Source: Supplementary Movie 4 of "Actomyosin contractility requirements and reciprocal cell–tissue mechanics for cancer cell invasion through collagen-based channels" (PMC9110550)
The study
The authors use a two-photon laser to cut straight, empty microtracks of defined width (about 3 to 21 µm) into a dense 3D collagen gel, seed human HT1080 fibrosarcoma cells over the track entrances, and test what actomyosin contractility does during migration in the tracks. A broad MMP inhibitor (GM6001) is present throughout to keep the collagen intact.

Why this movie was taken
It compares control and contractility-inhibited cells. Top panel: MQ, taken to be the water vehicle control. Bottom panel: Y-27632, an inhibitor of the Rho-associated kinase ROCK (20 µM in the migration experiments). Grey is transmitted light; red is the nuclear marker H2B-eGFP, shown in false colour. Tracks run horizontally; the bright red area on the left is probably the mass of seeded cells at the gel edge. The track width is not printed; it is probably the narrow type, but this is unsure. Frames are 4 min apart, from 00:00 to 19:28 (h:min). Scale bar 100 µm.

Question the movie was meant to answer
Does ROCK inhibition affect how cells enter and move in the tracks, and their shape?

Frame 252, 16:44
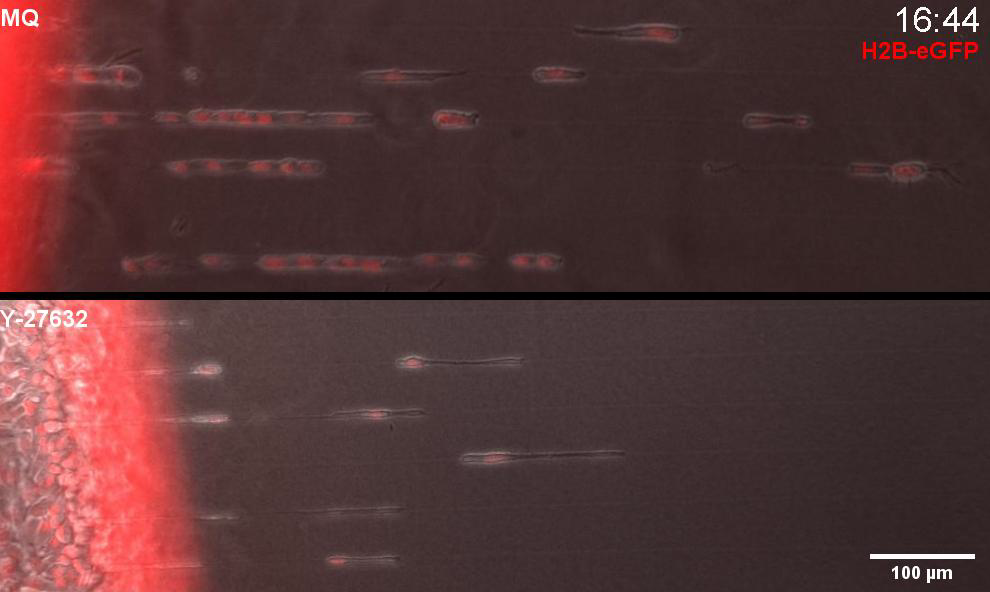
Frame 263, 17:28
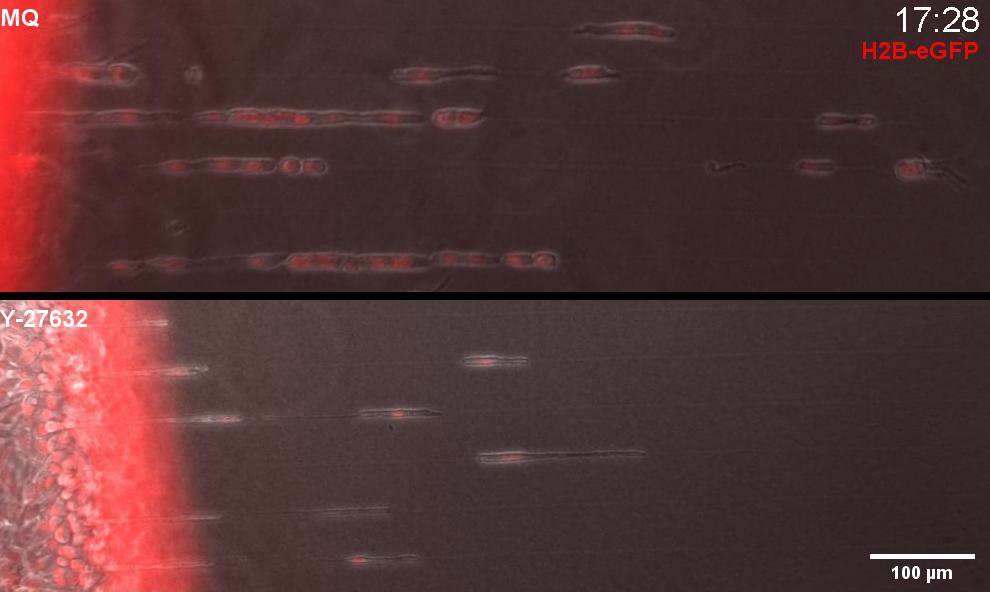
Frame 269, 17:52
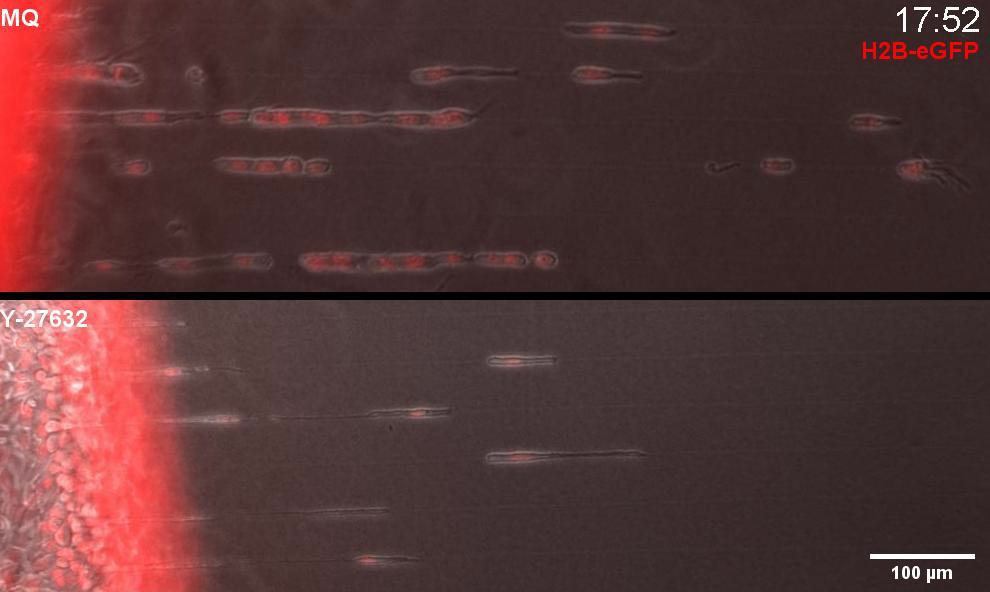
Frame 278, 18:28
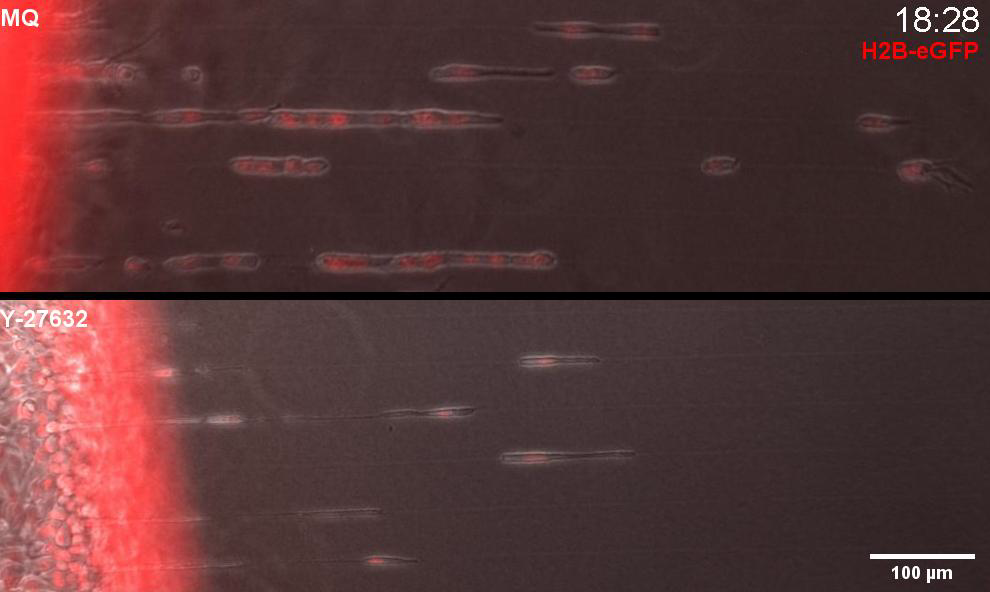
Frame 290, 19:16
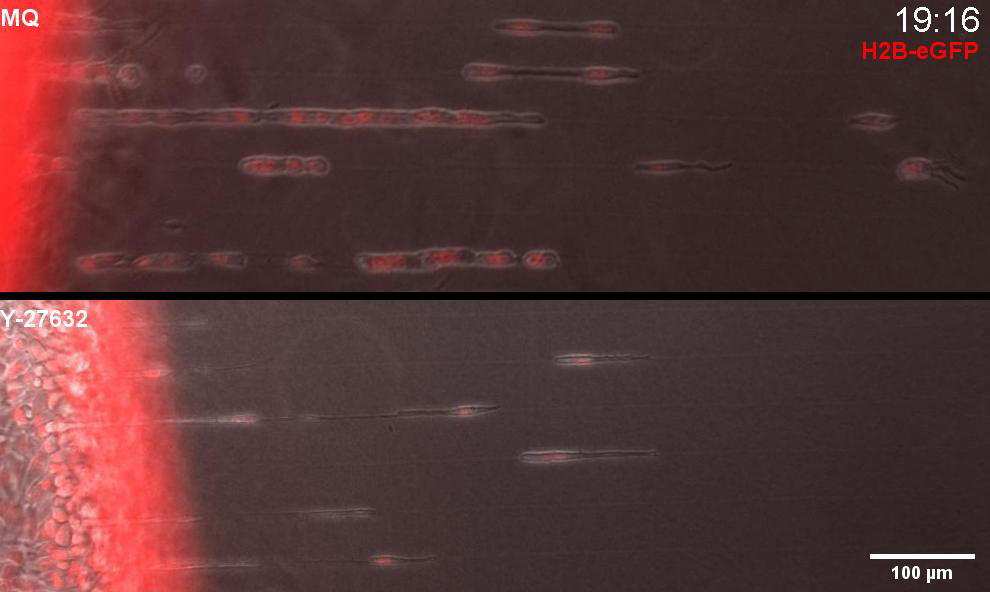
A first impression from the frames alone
Plate-like chromatin across a rounded control cell, then a round body with no clear H2B signal. From about 16:40 to 17:52 the H2B-eGFP in the swollen front cell often forms a narrow bar across the track axis (clear at 16:40, 17:12 and 17:52, more oval at 17:28). This looks like a metaphase plate seen edge-on. By 18:20 the front is a ring-like sphere without a clear nucleus and stays so to 19:28; two separating chromatin masses are never clear in the sampled frames. The notes do not describe it. Mitosis prolonged by confinement is known from other work. Inferred alternatives: stalled or failed division, death with loss of signal, a front pinched off without its nucleus, chromatin leaving focus, or an interphase nucleus flattened against a neighbour.

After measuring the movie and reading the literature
Slow but apparently completed cell division in narrow track
One control cancer cell at the entrance of a collagen track held its chromosomes in a metaphase plate for about an hour and a half and then separated them into two sets; the round body left in front is most likely one daughter cell rather than a failed division or a nucleus-free fragment.

The first reader saw a plate-like nucleus in the front cell of control track 2, then a round body seemingly without chromatin, and considered failed division, death or loss of the nucleus. Reading every frame supports an ordinary, slow division in this one cell.

What could not be shown comes first. A numerical dip score did not isolate the moment of separation, and the total red signal is contaminated by a neighbour, so neither proves equal segregation. Cytokinesis and survival are untested: there is no membrane or death label, and the movie ends 88 min after the split.

What is seen: the nucleus is broad until frame 247. From 248 to 270 a narrow bar crosses the cell, for 88-92 min. It is truly red and matches the colour of two other plates. At 271 (18:00) it is replaced by two red masses along the track, and a new bright boundary appears from 272. The first reader's frames, 269 and 276, fell either side.

The round body ahead of that boundary still carries red signal: 7.6 units, against 0.2 in the nucleus-free body in the same track. It has fallen 39% from the plate stage. That fits one of two daughters, but also some loss or defocus, and background is uneven (4.0 below the track). So 'no H2B' is not supported, while later death of this daughter is not excluded.

Two other control divisions were found by targeted viewing, not a full census. A wide-track cell in Movie 3 forms a plate for about 28-36 min, splits and shows a partition. A cell in track 4 of this movie forms a plate for about 20-24 min and shows two separate bars at frame 72. Thus chromatin separation is seen in 3 of 3 divisions, and the long plate in 1 of 3. Kymographs of five inhibitor tracks showed no evident fork, so no comparison between treatments is possible. The cause of the long plate, whether confinement, bulging at the track mouth, light, inhibitor or chance, is untested.

The source paper's text passages, five main figures and supplementary figures 1 and 2 show no division in tracks; mitosis enters only as an inhibitor control. HT1080 division along the axis of narrow collagen-coated channels is already published, without delay (PMC4872764). Delay under tight confinement is published for HeLa (PMC3382600), and metaphase hold when elongation is blocked is stated in PMC7887597. What is left as new is a single slow metaphase.

Verdict: the plate is real, the 'no separation, no chromatin' part is not supported, and the event is ordinary.

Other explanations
1) Stalled division or slippage without separation: against, two masses at 271-274; for, the dip score does not isolate the split and chroma is blocky; ~5%.
2) Division followed by death, or furrow regression: for, front body still round at 293 and red down 39%; against, no fragments seen, boundary persists, halving expected; ~15%, untested.
3) Nucleus-free front pinched off: against, 7.6 against 0.2 in the true nucleus-free body; for, uneven background (4.0 below the track); ~5%.
4) Interphase nucleus flattened on a neighbour: against, the bar is inside the cell, appears at 248, colour matches two other plates and it splits; ~2%.
5) Focus or compression: explains part of the late ring look, not the two masses.
Causes of the long plate (bulging at the track mouth, confinement, light, GM6001, chance misalignment) are all untested.

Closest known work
Nearest: PMC4872764 (passages read): HT1080 with H2B-mCherry dividing in 3D collagen and 12 µm collagen-coated channels, all elongated in narrow channels, axis along the long axis; mitosis shorter than on 2D. Same: cell line, confinement, axis. Differs: track material, no long metaphase. Left as new: only one slow metaphase in a soft collagen track.
PMC3382600 (passages read): HeLa squeezed to 3-7 µm show delayed, multi-daughter and uneven divisions and death; unconfined mitosis within 140 min. Same: delay under confinement. Differs: cell, geometry, stiffness.
PMC7887597 (passages read): cells push against collagen; mitosis stays in metaphase when elongation is blocked. A possible mechanism, untested here.
PMC4696517, PMC7063569: abstracts only, division and rounding under confinement.

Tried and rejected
Dip score for anaphase: does not discriminate. Total-signal conservation: contaminated, withdrawn as support. First Y-27632 row finder picked empty rows and was discarded; repeated on 5 tracks, no evident fork, one track without usable nuclear signal. Persistent round bright cell by a wide track (Movie 3, 206-292) and pale round cell (202-228): no plate or split. Track 4 leader group, 140-251: nuclei sort apart, no plate. No numeric 2D HT1080 mitosis time was found in the passages read.

